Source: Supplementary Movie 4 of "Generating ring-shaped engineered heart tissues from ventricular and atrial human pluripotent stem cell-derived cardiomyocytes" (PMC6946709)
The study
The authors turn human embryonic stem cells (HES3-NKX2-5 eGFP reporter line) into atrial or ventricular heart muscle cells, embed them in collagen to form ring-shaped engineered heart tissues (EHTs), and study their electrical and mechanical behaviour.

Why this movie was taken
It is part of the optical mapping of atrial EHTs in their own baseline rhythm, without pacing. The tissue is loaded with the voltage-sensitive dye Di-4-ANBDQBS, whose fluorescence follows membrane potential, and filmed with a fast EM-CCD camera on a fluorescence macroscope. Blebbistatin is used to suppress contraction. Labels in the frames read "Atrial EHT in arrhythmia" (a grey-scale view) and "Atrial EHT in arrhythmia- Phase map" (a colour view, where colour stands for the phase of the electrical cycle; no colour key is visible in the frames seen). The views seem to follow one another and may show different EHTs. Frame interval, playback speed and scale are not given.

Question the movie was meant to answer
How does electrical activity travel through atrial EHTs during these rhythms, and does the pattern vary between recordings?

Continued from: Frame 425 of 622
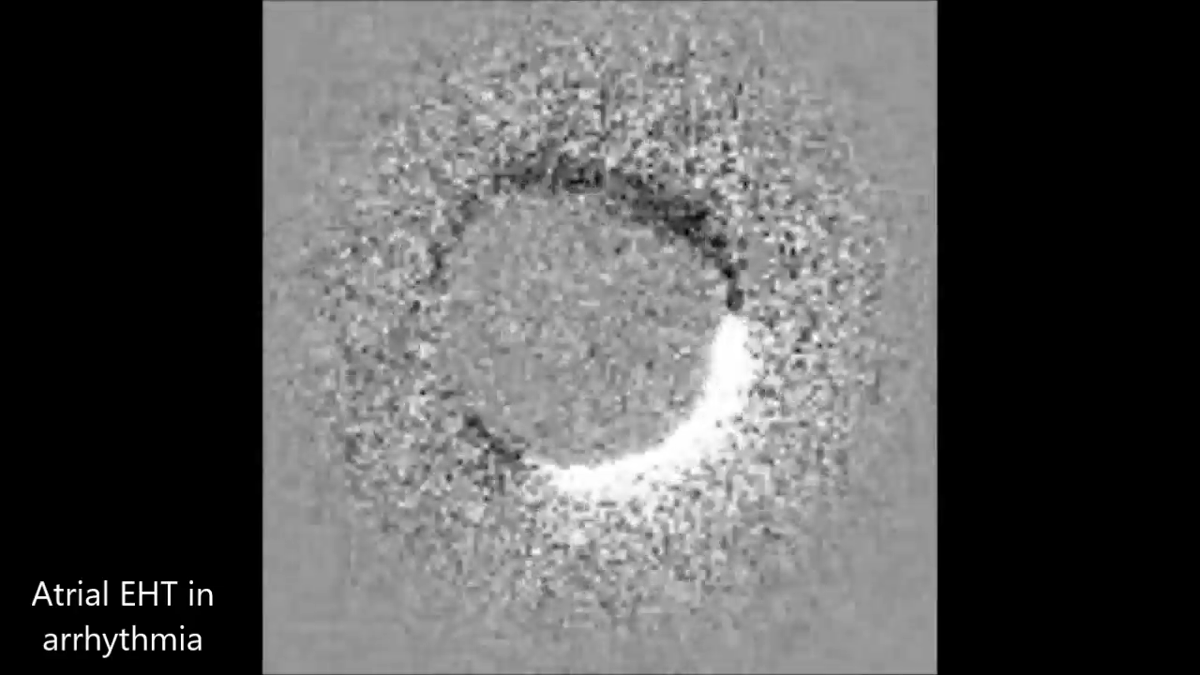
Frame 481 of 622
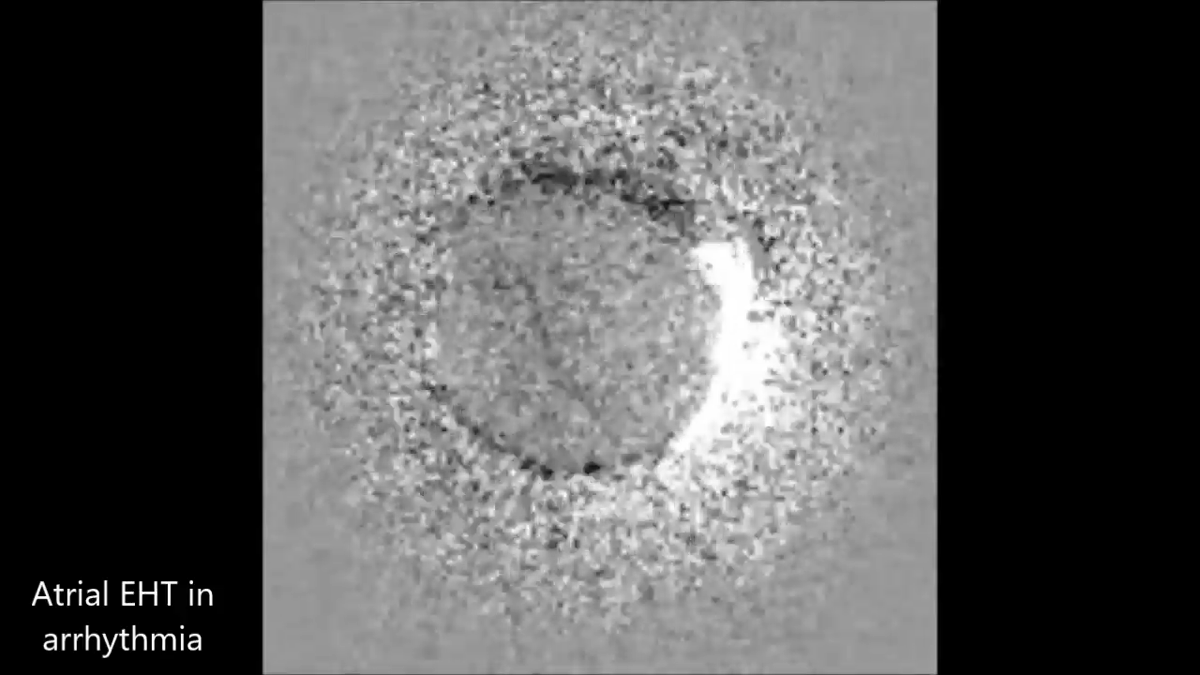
The fourth ring's muscle keeps one wave circulating counterclockwise around the lumen with a steady cycle, as expected of stable re-entry anchored to the hole. It makes about three more turns here, still near 18 frames each, so the arc is back at nearly the same place after 37 frames because two turns have passed. No partner ever appears opposite it. In the current frame the front is climbing the flank where the signal is strongest, away from the lower wall.

The arc spans roughly a quarter to a third of the rim where the signal is strong, probably leaving ample recovered muscle ahead of the front. Such an excitable gap would explain why the wave meets no refractory tail and persists without a pacemaker. On the weaker flank it again dims and then reappears beyond, at the expected time, so conduction continues through that muscle on each turn. The delay there has not grown into block, and the fixed length of the path around the hole probably helps keep the rhythm regular.

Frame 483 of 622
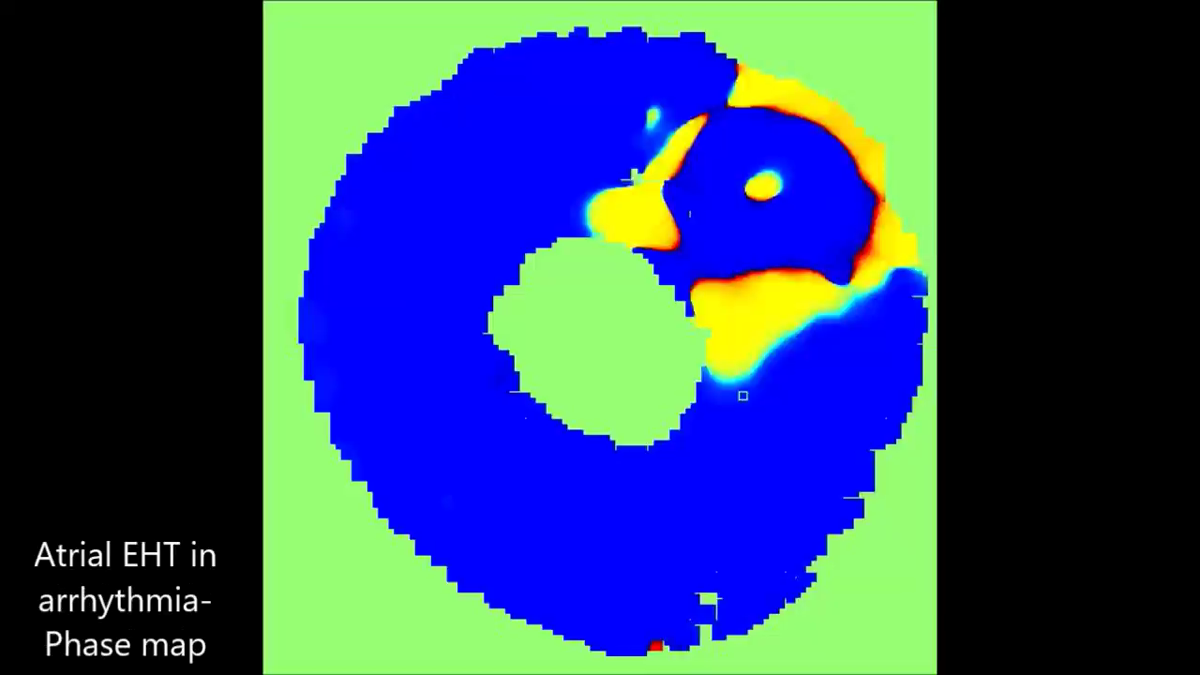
This fifth view shifts from raw voltage to phase, meaning where the cells stand in their electrical cycle. It is probably the third ring again and not a new one: its hole fits inside that ring's lumen, and the muscle is again driven from the same flank. A band of one phase almost encircles an island of muscle there and reaches the lumen on both sides, in line with the two arms seen before.

Inside the island, a small spot has the band's phase again, so its centre is about a full cycle ahead. That nesting means a new wave is starting while the previous one is still spreading and dividing around the lumen. A focus would look like this, but so would one moment in the turn of a small rotor, and the band breaks near the upper wall and beside the lumen, where wave ends could curl. One map cannot separate them, although the clockwise curl in the third ring's source flank favours the rotor.

Most of the ring shares a single phase. That could be rest, or it could come from how phase was calculated at the start of the recording.

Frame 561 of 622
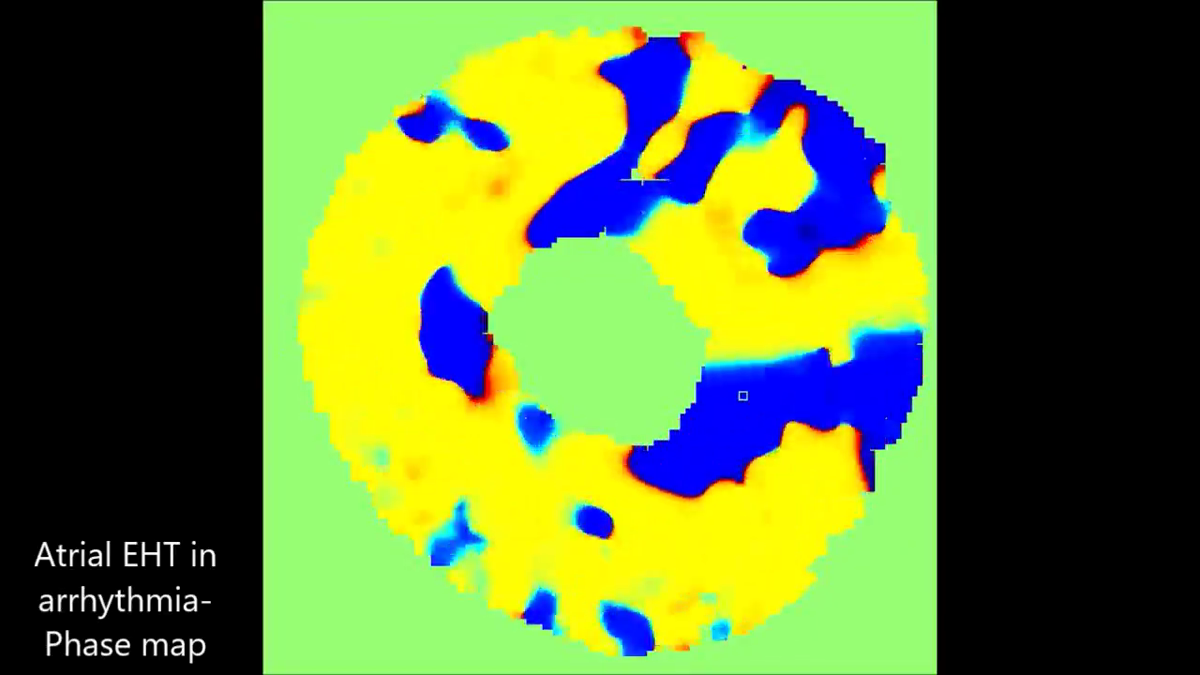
The atrial muscle keeps re-exciting from within the same flank through a small rotor. The spot inside the island grows into a hook whose tip sweeps clockwise over the top, down the outer side and underneath, closing into a loop. A tail of the same phase then rises from below into the centre, where it pinches off as a new spot and the turn begins again. The stages follow directly from frame to frame, and hook and loop return after about 37 to 39 frames, which is one cycle. The phases also wind once around a fixed region inside the island, as a focus would not require.

The outer part of each turn joins the older band and leaves in two arms around the lumen, one each way, with new arms starting at the same cycle. The free end suits a wave curling into cells that have just recovered, which short refractoriness would allow. The loop briefly looks closed, so a breakthrough from deeper layers may contribute.

The far flank, where the arms should meet and cancel, breaks into shifting patches of mixed phase, then becomes largely uniform. Colliding waves could do this, but so could weak signal that makes phase unreliable.

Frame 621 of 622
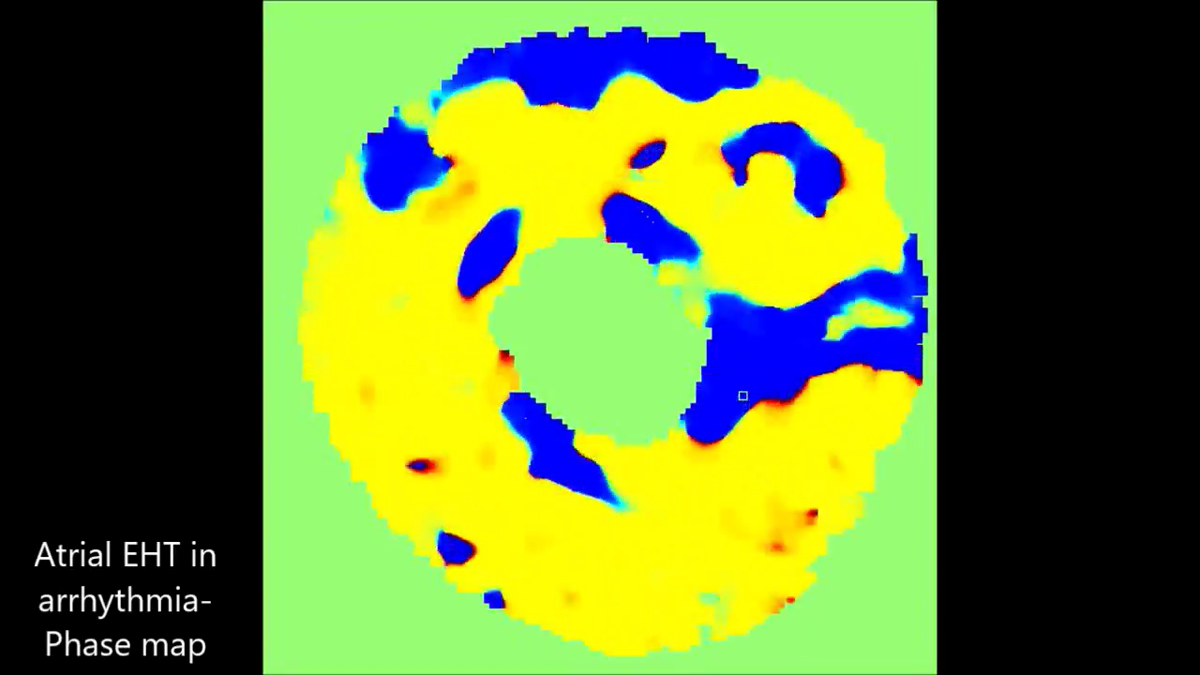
The atrial muscle is still driven from the same flank, and the small rotor continues, though less cleanly than before. Early in this interval the hook's tip curls clockwise as it did in earlier cycles; the hook then thins and breaks into fragments. It re-forms around frame 599 at the top of the island, sweeps down the outer side, closes underneath by about frame 617 and leaves the hooded arc seen now. The hooks near frames 569 and 603 are about 34 frames apart, roughly one cycle, so the source recovers its rhythm even when its pivot is unclear. The fringe that leads the outgoing arms also lies on the advancing side of the hook, as expected if cells there are entering a new cycle.

Along the lumen, segments keep moving both ways toward the far flank through the fragmented stretch, where waves probably cancel; patchy phase hides any collision. Their steadiness suggests that the fragmentation is partly a failure of the phase calculation in weak signal and not a true stop, though a wandering core would look similar.

Across these recordings atrial rings sustain different arrhythmias: one wave around the hole in the fourth, and re-entry within the wall feeding two arms in the third and in this map.

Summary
Atrial cardiomyocytes pass depolarisation through gap junctions (known from heart muscle generally), and each refractory tail decides where the next wave can go. Playback timing is unknown, so times are movie frames. In the first ring (frames 1–108), a faint but regular ten-frame rhythm carried successive waves counterclockwise over the top of the ring and down one flank; their source is hidden. In the second (109–228), waves ran clockwise around the lumen every 12.6 frames and curled around a spot in the wall at its edge. In the third (229–358), waves left one flank both ways about every ten frames, two per arm, with a clockwise curl inside that flank. In the fourth (359–482), one arc circled the lumen counterclockwise every 18 frames.

The phase map (483–622) shows a clockwise rotor in one flank. Its hole fits inside the third ring's lumen and its source and direction match, so it is probably the same ring. Its cycle lasts about 37 frames against ten in the raw view, so it is probably played more slowly.

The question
The movie answers this well for pattern. Activity travels as orderly, repeating waves, and the route differs between recordings: one wave around the hole in the fourth ring (359–481), a small rotor in the wall feeding two opposite arms in the third (229–357 and 483–621), waves that circulate and curl at the lumen's edge in the second, and a train of closely spaced waves in the first. In the companion recordings, one ventricular ring's wall brightens almost completely on each beat and then rests. The authors likewise describe normal activation in ventricular rings and multiple re-entrant circuits in most atrial ones [PMC7979785]. Open points are the first ring's source, whether the second ring's circuit closes around the hole, and any contribution from deeper muscle. Without a frame interval or scale, neither rate nor conduction velocity can be measured, and cycle lengths can be compared only if playback was the same.

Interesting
First, three rings carry more than one wave at once: a front in the third needs about 16 frames to cross half the ring, or one and a half cycles. The excitation wavelength is probably short, through brief refractoriness, slow conduction or both. I am fairly confident. Atrial-like human cells have shorter action potentials than ventricular-like ones, and rotors can be induced in sheets of them [PMC5509676]; simulated rings of human stem-cell cardiomyocytes can also hold several circulating waves [PMC7031392]. Mapping velocity and action potential duration before and after a drug that prolongs refractoriness would test this.

Second, the third ring's rotor keeps to one flank, in the raw view and the phase map alike. Confidence in the rotor is fairly high, but low for why it stays there; poor coupling, fibrosis or uneven cell alignment could anchor it. Tracking its pivot cycle by cycle, staining the site for connexins and collagen, and ablating it locally would help.

Third, the fourth ring's cells are bright for only about a fifth of each turn, suggesting a wide excitable gap, and the wave advances about half as fast on the weak-signal flank. My confidence is moderate, because bright time need not equal refractory time and weak signal blurs arrival times. Timed extra stimuli should reset or stop the circuit if a gap exists, and cutting the ring should end it.

